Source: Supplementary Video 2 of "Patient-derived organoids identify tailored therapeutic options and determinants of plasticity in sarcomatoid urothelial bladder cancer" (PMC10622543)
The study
The authors grow long-term organoid lines from tumours of patients with sarcomatoid or conventional urothelial bladder cancer, and compare their appearance, molecular profile, behaviour in culture and drug responses.

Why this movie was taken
It is one of a set of in vitro invasion assays run on several organoid lines. This one shows UroBC-01, a line from a conventional urothelial carcinoma, with no drug treatment. Single cells from organoids were seeded in a low-adherence, U-shaped 96-well plate (125 to 1000 cells per well; the number for this well is not stated) and left 5–8 days to form a spheroid at the bottom. Most of the medium was then replaced with Matrigel, and the well was imaged in an Incucyte live-cell system, with monitoring described for the following 7 days. Single bright-field panel, no fluorescent marker. No clock or scale bar is visible in the frames supplied; the frame interval is not stated. The other objects and lines in the field are not identified by the paper.

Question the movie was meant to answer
How do the size, shape and edge of the spheroid behave over time in Matrigel, and do cells enter the surrounding gel?

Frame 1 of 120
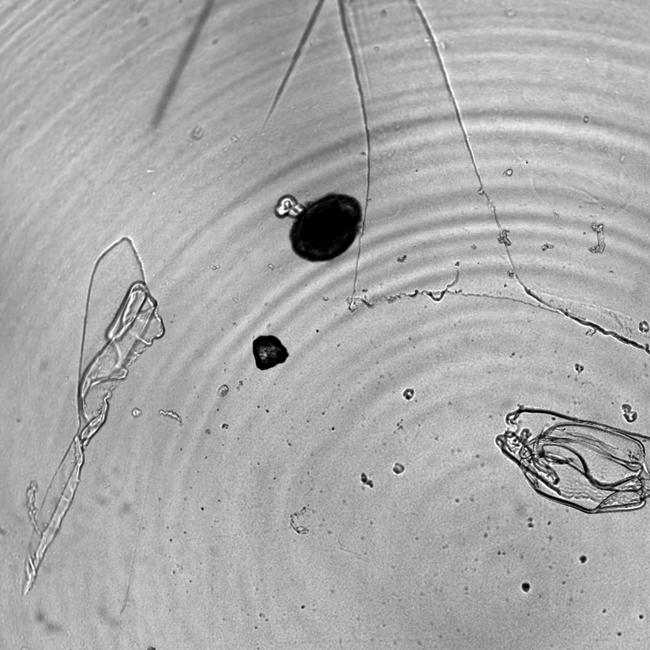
The urothelial carcinoma cells have packed themselves into one compact spheroid, the oval body so dense that bright-field light barely passes through it. With no surface to grip in a low-adherence well, carcinoma cells generally hold on to each other instead, chiefly through E-cadherin junctions, and actomyosin tension rounds the aggregate. In other spheroids of this kind, dividing cells concentrate near the rim, where oxygen and nutrients arrive; whether this core is starved or dying cannot be judged through such an opaque mass.

Matrigel, rich in laminin and collagen IV, now gives the outer cells a basement-membrane-like substrate for integrins. The assay asks whether they stay cohesive, growing as a unit or pushing out collective buds, or loosen their junctions and enter the gel as strands or single cells, which takes traction and often proteolysis.

At the start the spheroid is non-invasive: its edge is smooth and continuous, with no protrusions or cells radiating from it. A small, refractile cluster touches one side, probably loosely attached or shed cells, perhaps dying, rather than an invading strand. The smaller, angular dark body nearby could be a second aggregate or debris, and the scattered specks cannot be counted as escaped cells, since they precede any invasion seen here.

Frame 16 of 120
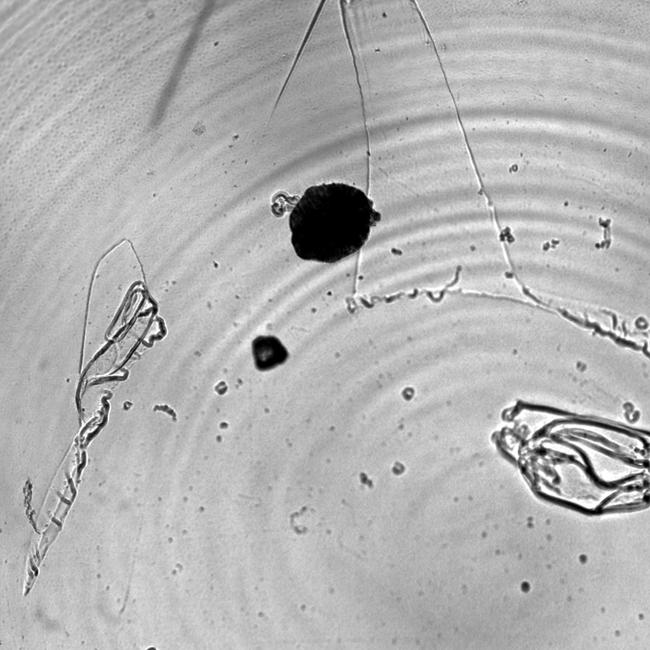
The carcinoma cells are expanding as one cohesive mass: the spheroid's silhouette has grown by roughly two-fifths, and the tilted oval has become rounder and faintly lobed. Only about a tenth or less belongs to the early focus shift, because the silhouette gains a further third after it. Division near the rim is the likeliest cause, and if the movie spans the seven days described, about a day has passed, enough for some cells to divide. Flattening or loosening of the aggregate could add area without new cells, and a projection cannot separate these.

The shallow lobes suggest that rim cells now push outward unevenly, perhaps through local proliferation or relaxed cortical tension. A small knob appears late on the side opposite the refractile cluster and changes shape: an early collective bud or cells being shed, not yet clear invasion. No strands or single cells visibly leave for the gel.

Two dark specks close to the lower flank have crept toward the spheroid by about a tenth of its diameter, which could be an early pull on the matrix or the fresh gel settling. The angular dark body has not grown, which favours debris or an inactive aggregate.

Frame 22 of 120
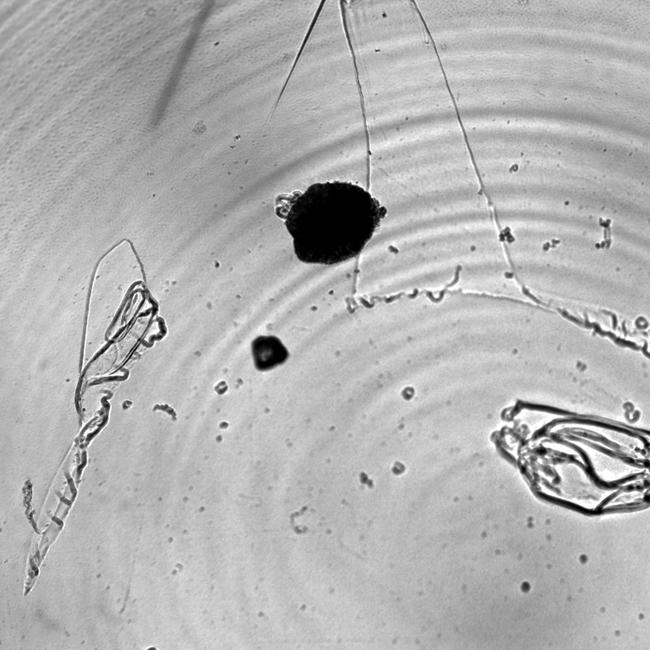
The carcinoma cells are still enlarging the spheroid as a single mass, its silhouette gaining roughly another tenth in area. The rim is becoming finely bumpy, especially on the upper side, as if individual cells or small groups now stand out from the surface. Local division or weaker cortical tension could produce this, and neither requires loss of cell–cell junctions.

The carcinoma cells may also be pulling on their matrix. Several nearby specks shift slightly toward the spheroid while the well marks stay put, and the refractile cluster draws inward as the expanding margin meets it. Pure pushing growth should displace embedded particles outward, so integrin-linked actomyosin traction is plausible, though settling or gel relaxation could also move them.

The small knob persists and extends slightly farther, which makes a passing shed clump less likely and an early collective bud somewhat more likely. No strand or single cell visibly enters the gel.

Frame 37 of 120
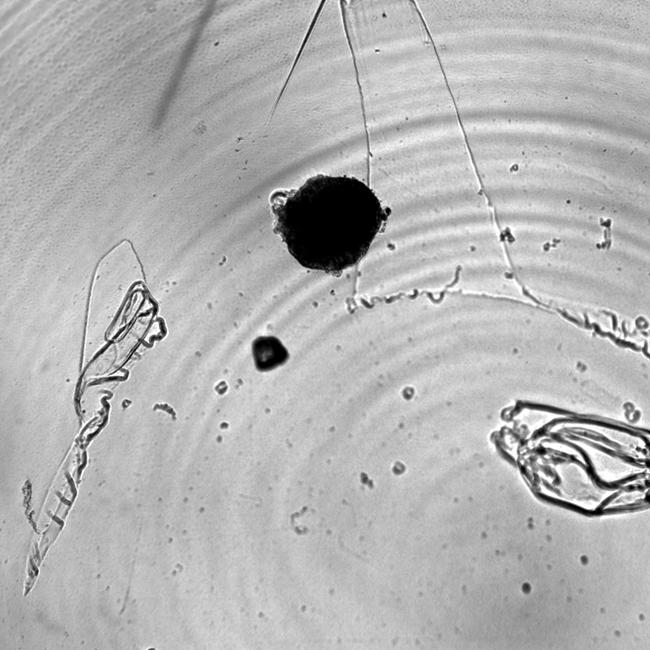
The carcinoma cells keep growing the spheroid as one cohesive body. Its silhouette gains roughly a quarter in area, and the flattened lower flank fills out so that the mass becomes rounder. Equal expansion in depth would mean a little over two-fifths as much volume again, so proliferation is likely, although flattening or looser packing could contribute.

The surface cells are changing more than the overall shape: small, translucent bumps now fringe the flank beside the refractile cluster and the lower edge. These are probably rim cells rounding up, dividing or forming short buds, with some perhaps being shed. All remain attached, and no strand or separated cell clearly enters the gel.

Nearby specks on different sides have again moved toward the spheroid, which strengthens the case for traction on the matrix over simple drift. The expanding margin now pushes the refractile cluster outward and partly covers it. The opposite knob merely travels with the margin, weakening my earlier suggestion that it was an extending bud.

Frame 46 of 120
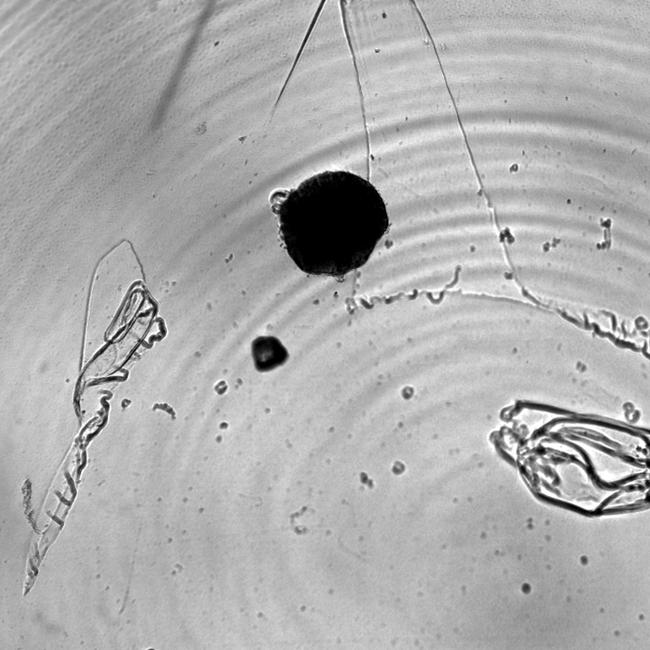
The carcinoma cells continue to enlarge the spheroid as one body, adding about a sixth to its silhouette, while the surface becomes rounder and smoother. The rim seems to be resolving irregularities rather than developing them into invasion: the long-lived knob flattens into the margin, and a short stub on the upper edge appears and then disappears within a few frames. Cell–cell adhesion and cortical actomyosin tension could draw such cells back in, or the growing mass could overtake them. The knob's last trace goes in the same step that the stub appears, so a slight turn of the opaque body may have hidden one and exposed the other; shedding is also possible. Either way, my early reading of the knob as a collective bud now looks wrong.

Small bumps still fringe the flank beside the refractile cluster, but they do not lengthen. Nearby specks, most clearly those on that side, again shift toward the spheroid, consistent with continued pulling on the matrix. Traction without strands or escaping cells suggests that the cells engage the gel yet remain cohesive, with proliferation probably driving the expansion.

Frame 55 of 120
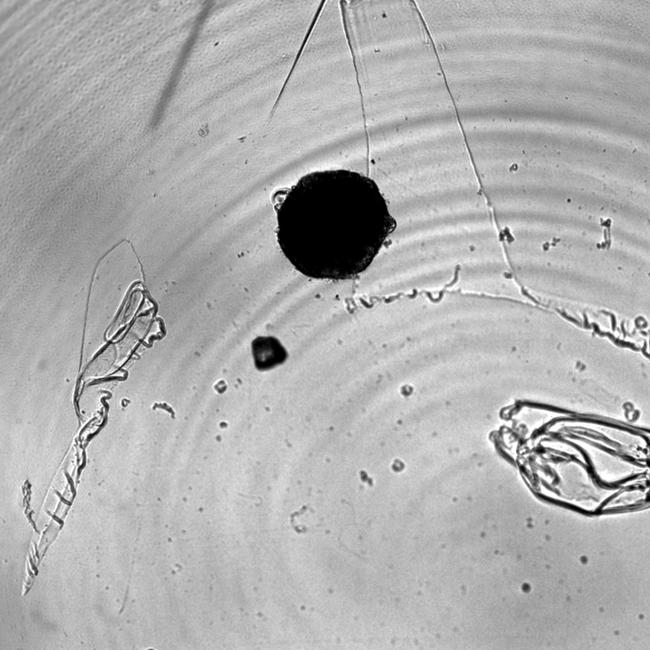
The carcinoma cells are still expanding the spheroid as one cohesive body, adding roughly an eighth to its silhouette. The fringe beside the refractile cluster has largely been absorbed, as the advancing margin overtakes its small bumps and covers more of the cluster itself.

On the opposite flank, a translucent, rounded bump emerges late in the interval. It is probably a few rim cells bulging outward through local division, early budding or blebbing, or cells about to be shed. It lies near the former knob, so I may have been too quick to treat that site as resolved, but one brief appearance does not establish a bud.

The cells also seem to keep pulling on the gel: a speck pair beside the spheroid shifts clearly inward, while farther specks move less and the well marks stay still. That fall-off with distance fits traction better than uniform drift, though gel relaxation remains possible. No strand or detached cell visibly enters the matrix.

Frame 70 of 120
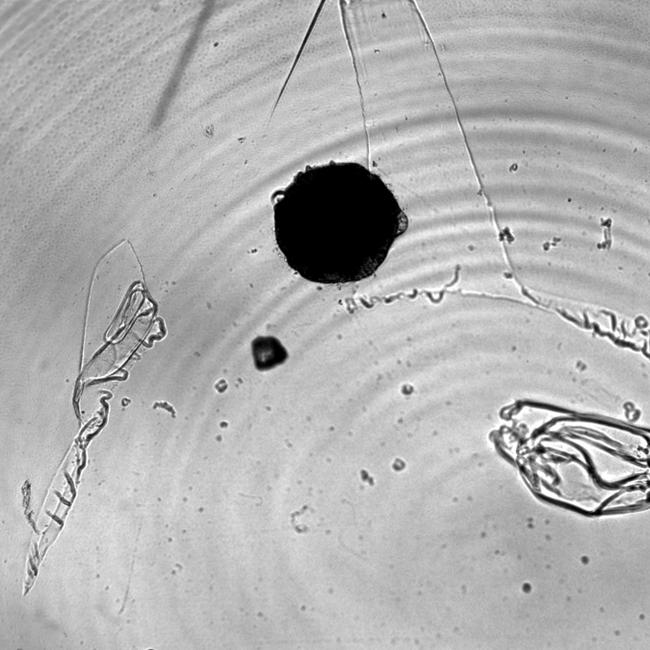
The carcinoma cells are still enlarging the spheroid as one cohesive body, adding a fifth to a quarter to its silhouette over this longer interval, with no clear slowing. Continued proliferation remains the likeliest driver, though loosening or flattening could contribute.

The rim stays active. The translucent bulge opposite the refractile cluster shrinks to a thin edge, then re-emerges broader late in the interval. A few rim cells probably push out there, are overtaken by the advancing margin or drawn back, and bulge again, which makes a persistently weak or proliferative site more plausible than one shedding event. That site is not unique, however: a second translucent cap rises on the upper edge and sinks back within about three frames, too briefly for growth by division and more like a bleb, a small fluid pocket or cells turning into view. Tiny bumps then dot the same edge, all attached. None of these broad, rounded bulges is an invading strand.

Specks beside the spheroid again move inward, nearer ones farther than more distant ones, while at least one nearby speck stays fixed, perhaps because it lies on the plastic. Matrix traction thus remains likely, yet no cell visibly enters the gel.

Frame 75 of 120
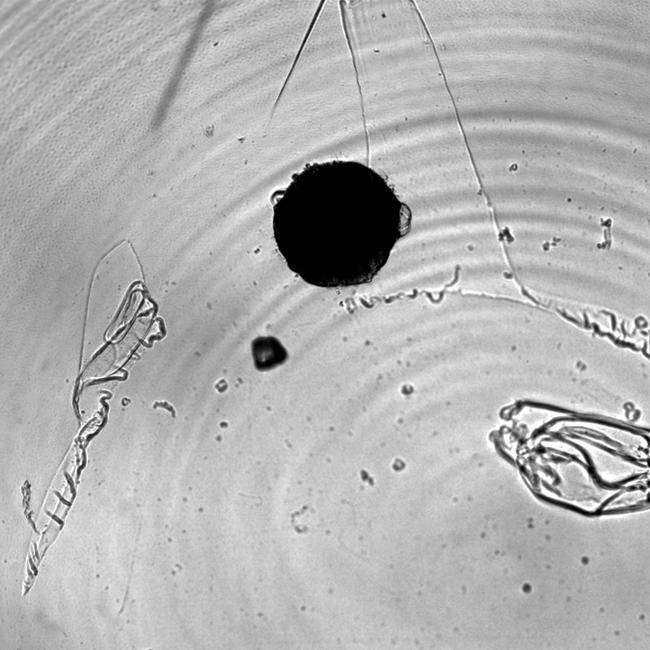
The carcinoma cells continue the same cohesive expansion, adding only a few percent to the silhouette, mostly as the lower flank rounds out. Over so short an interval this does not show whether growth is slowing.

The most informative change is the bulge opposite the refractile cluster, which now persists and widens into a smooth, translucent dome with a thin, sharp outer boundary. Its clarity next to the opaque mass suggests a thin layer of cells over fluid, or a few loosely packed cells. A small fluid-filled blister, perhaps inflated by epithelial ion and water transport, would also explain its earlier shrinking and re-emergence, so my emphasis on a proliferative site may have been too strong; a large bleb or swelling, dying cells remain possible. Its blunt outline does not suggest invasion.

Tiny bumps fringe the upper flanks, probably rounded or loosely attached rim cells. A nearby speck pair again moves inward, consistent with continued matrix traction, yet no strand or migrating cell clearly enters the gel.

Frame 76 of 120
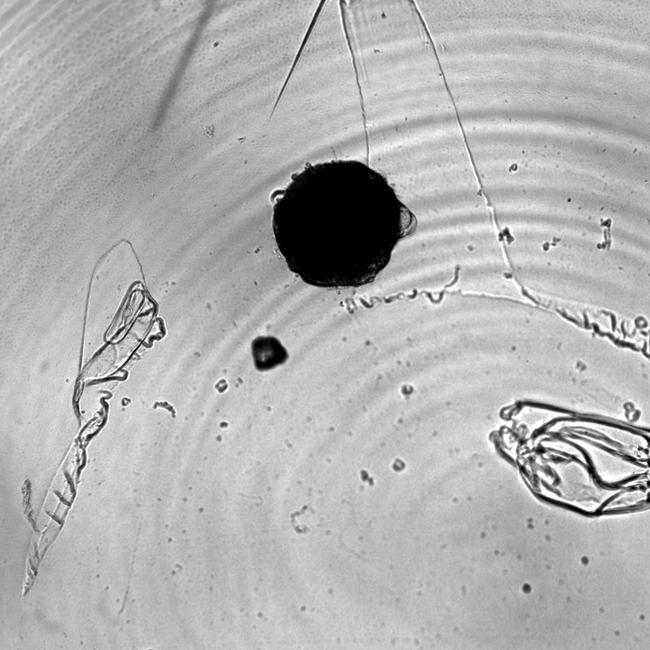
The rim cells opposite the refractile cluster push their translucent dome farther out while the rest of the spheroid barely changes. In a single frame step the dome gains roughly half again in height, and its rounded outline becomes a blunt cone with fine internal contours. If the movie spans seven days, this took between one and two hours, which is fast for growth by division alone. Fluid filling a blister, a large bleb, or loosely held cells being squeezed from the mass would fit better. The internal contours suggest several cells or folded layers rather than one empty blister, so I would hold the fluid explanation less firmly.

The tapered shape is worth following, because an early collective protrusion could begin this way, but its base is still broad and no strand or separate cell leaves it. The fine bumps on the upper flank on the dome's side are less distinct, though a slight focus change may account for that. Nearby specks hardly move, so this step adds nothing on traction.

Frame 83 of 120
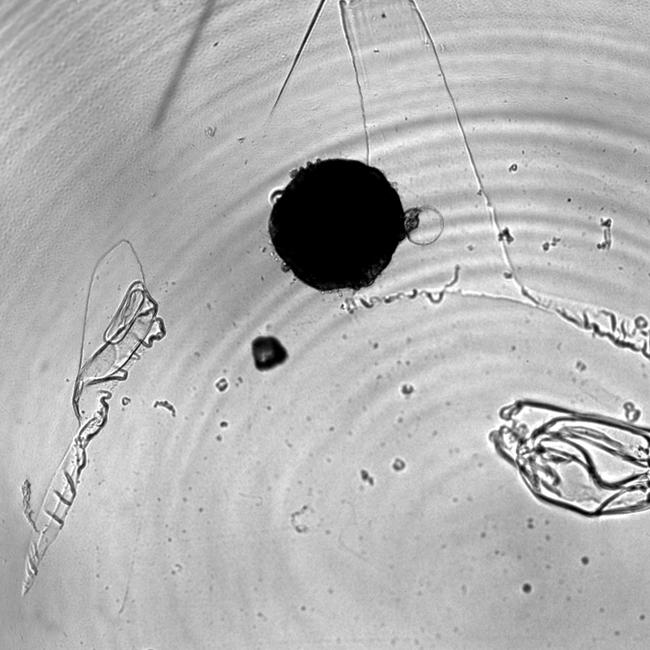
The rim cells opposite the refractile cluster have probably inflated a fluid-filled blister, not started an invasive strand. Their blunt cone rounds up within one or two frame steps, then swells more slowly into a thin-walled, clear sphere about a quarter as wide as the spheroid. That supports the fluid explanation, so I was wrong to hold it less firmly, and the tapered shape was not an early protrusion. The blister is several times wider than the single-cell-sized rim bumps, which favours a stretched cell layer, perhaps filled by ion-driven water transport, over one cell's bleb. Fluid released from a dying interior is also possible.

Late in the interval, a dark, granular plug emerges at the blister's base: probably extruded cells or debris, or folded wall. It remains attached.

Meanwhile the carcinoma cells enlarge the silhouette by roughly another tenth, and small bumps multiply along the flanks. Specks beside the lower flank again move inward, consistent with traction, but no cell clearly enters the gel.

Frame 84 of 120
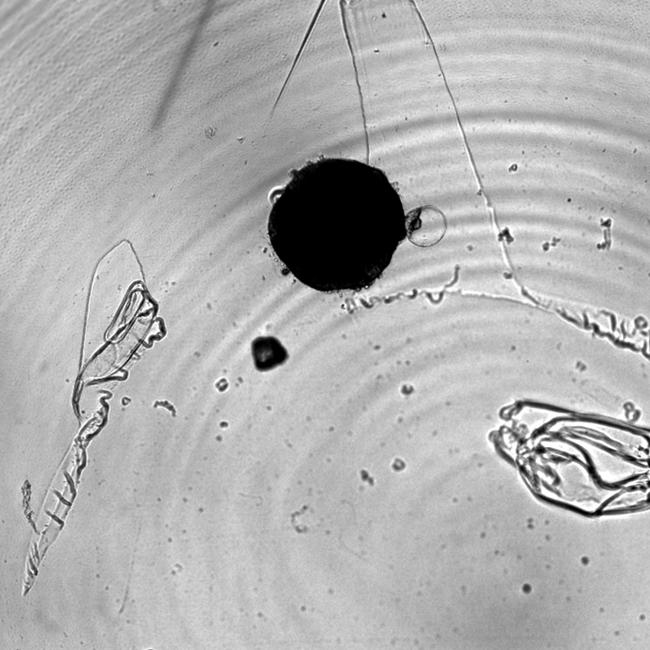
The rim cells' blister keeps filling: in this single step its clear sphere widens by roughly a tenth while staying round and attached to the spheroid. If it is truly spherical, that is about a third more volume, so inflation has not stalled, and a thin wall with no visible leak or collapse suggests a closed layer under fluid pressure. Ion-driven water transport remains the probable source, with osmotic swelling or fluid from dying cells as alternatives.

The granular plug at the base becomes darker and more compact and now lies largely within the sphere's outline. Loose cells or debris may be packing together there, or the plug may simply be turning; a projection cannot show whether it is inside the cavity or overlaps it.

The main mass hardly changes. Its rim bumps and the small dark body on the lower flank look slightly different, but focus could explain that. No strand or cell visibly enters the gel.

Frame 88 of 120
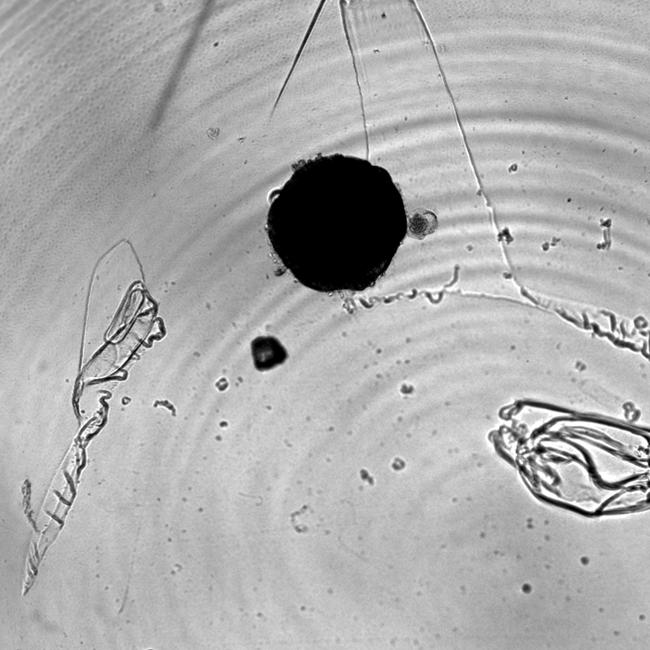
The rim cells' blister has most likely burst or drained. It keeps filling for three more steps, reaching about a third of the spheroid's width, then collapses within a single step to a granular clump with a small, clear rounded cap. Slow filling and abrupt loss fit a closed layer stretched until its wall or junctions fail; inflating epithelial cysts can behave this way. Fluid could instead have drained into the spheroid.

The plug loosens and turns paler and grainier one step before the collapse. Its cells may have been swelling or dying, so death could have weakened the layer, though a turn or focus change would look similar. The remnant stays beside the rim, with no cells visibly scattering into the gel.

Meanwhile the carcinoma cells add about five percent to the silhouette, so the collapse has not stopped growth. Specks opposite the blister creep inward both before and after it, consistent with continued traction.

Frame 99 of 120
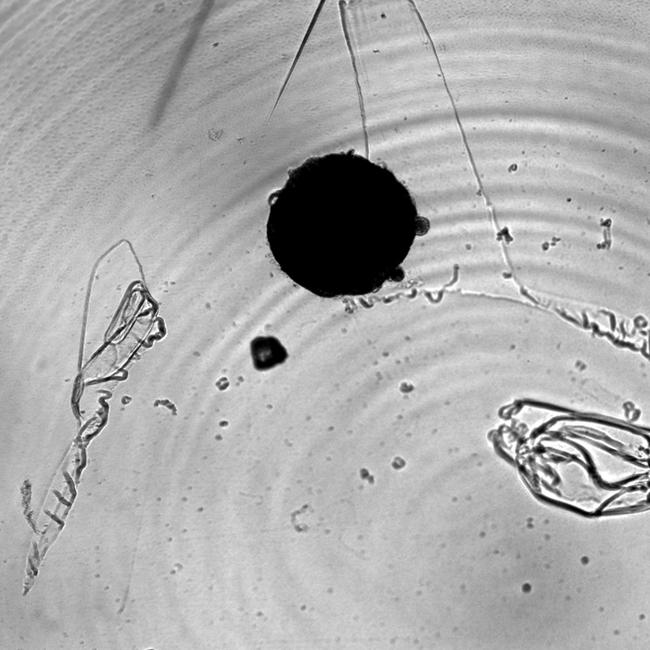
The carcinoma cells keep enlarging the spheroid as one cohesive mass, adding roughly an eighth to a seventh to its silhouette. Most of the advance is on the blister side and lower flank, while the edge by the refractile cluster barely moves. Uneven proliferation could do this, as could a slight shift of the whole body.

The blister does not refill. Its remnant loses the clear cap within about two steps and condenses into a small, round clump, which the advancing margin draws level with and partly covers. That fits a ruptured wall contracting around extruded or dying cells; an intact, drained layer might have swollen again.

A compact, dark knob with granular material beside it appears on the lower flank below the remnant, only at the end of the interval. Such sudden emergence suggests extruded cells, or a lump rotating into view, more than growth by division; a bud remains possible. Nearby specks creep inward only slightly, adding little on traction. No strand or migrating cell clearly enters the gel.

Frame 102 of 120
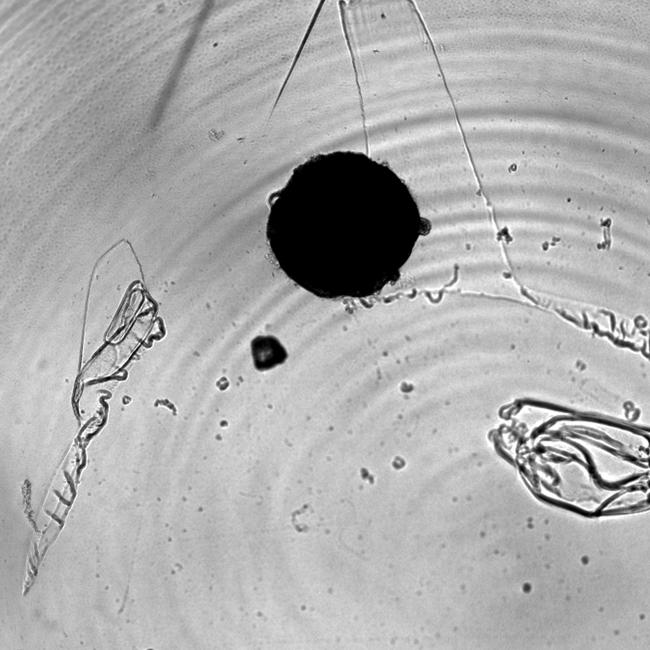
The carcinoma cells keep expanding the spheroid as one cohesive body, adding only a few percent to its silhouette, mainly on the blister side and lower flank. The edge beside the refractile cluster again barely moves, so growth or a slight shift of the whole mass remains lopsided.

The dark knob on the lower flank does not develop into a bud. Over three steps it sinks into the outline until only a low bump with some granular material remains. The advancing margin probably overtakes it, although rotation behind the opaque mass or retraction by adhesion and cortical tension would look the same. This fits extruded cells or a passing lump better than directed outgrowth.

The blister remnant is also more deeply covered and shows no sign of refilling, which supports a failed wall. Fine granules still fringe the flank below the refractile cluster, perhaps shed or loosely held rim cells, but no strand or migrating cell visibly enters the gel.

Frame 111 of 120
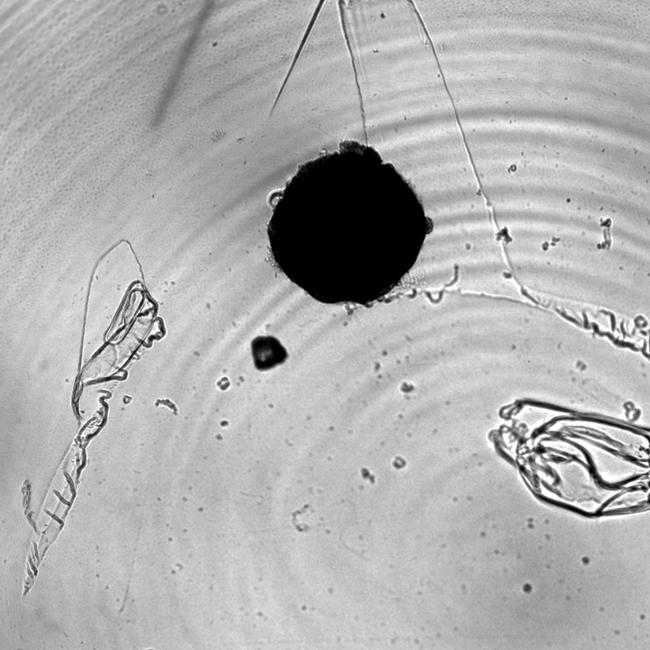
The carcinoma cells keep expanding the spheroid as one cohesive body, adding roughly a tenth to its silhouette, again mainly away from the refractile cluster. That cluster is no longer being covered and even looks slightly more exposed, so a small shift or rotation of the whole mass probably contributes to the lopsided advance.

The main new activity is on the upper edge. A small dark knob appears there within two steps, then settles into the outline as a blunt corner. A broader, granular cap then rises around the same place and widens by the end, with a shallow notch beside it. This sequence suggests rim cells loosening or being extruded as a group, possibly dying, though local proliferation or a lump rotating into view could look similar. The cap is broad and attached, unlike an invading strand.

The blister remnant and the lower-flank bump are further absorbed. Nearby specks hardly move, and no strand or separated cell clearly enters the gel.

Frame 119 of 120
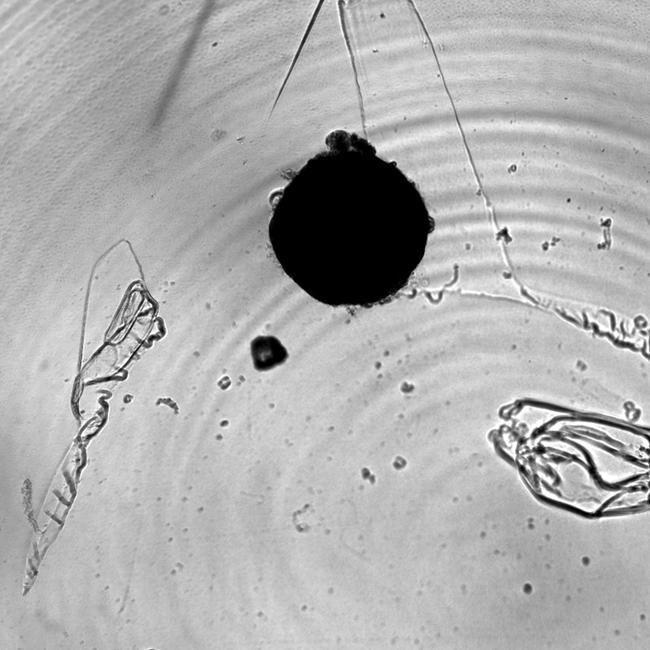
The rim cells at the upper edge are most likely being extruded as a group, perhaps dying, and not invading. In the first step the broad cap rises into a rounded, granular, partly translucent lobe, then stays about the same size while dark fragments gather beside it. That fast emergence followed by a plateau fits cells squeezed from the packed mass better than sustained division or migration, although a small bud remains possible.

A short granular wisp also appears between this lobe and the refractile cluster, and persists. It projects outward and is the nearest thing here to a strand, but its frayed outline and failure to lengthen suggest shed material or loosely attached cells.

The carcinoma cells add only a few percent to the silhouette, less than over the previous, similar interval, so expansion may be slowing, though rotation or cell loss could mask growth. The main edge remains rounded and compact, and no migrating cell clearly enters the gel.

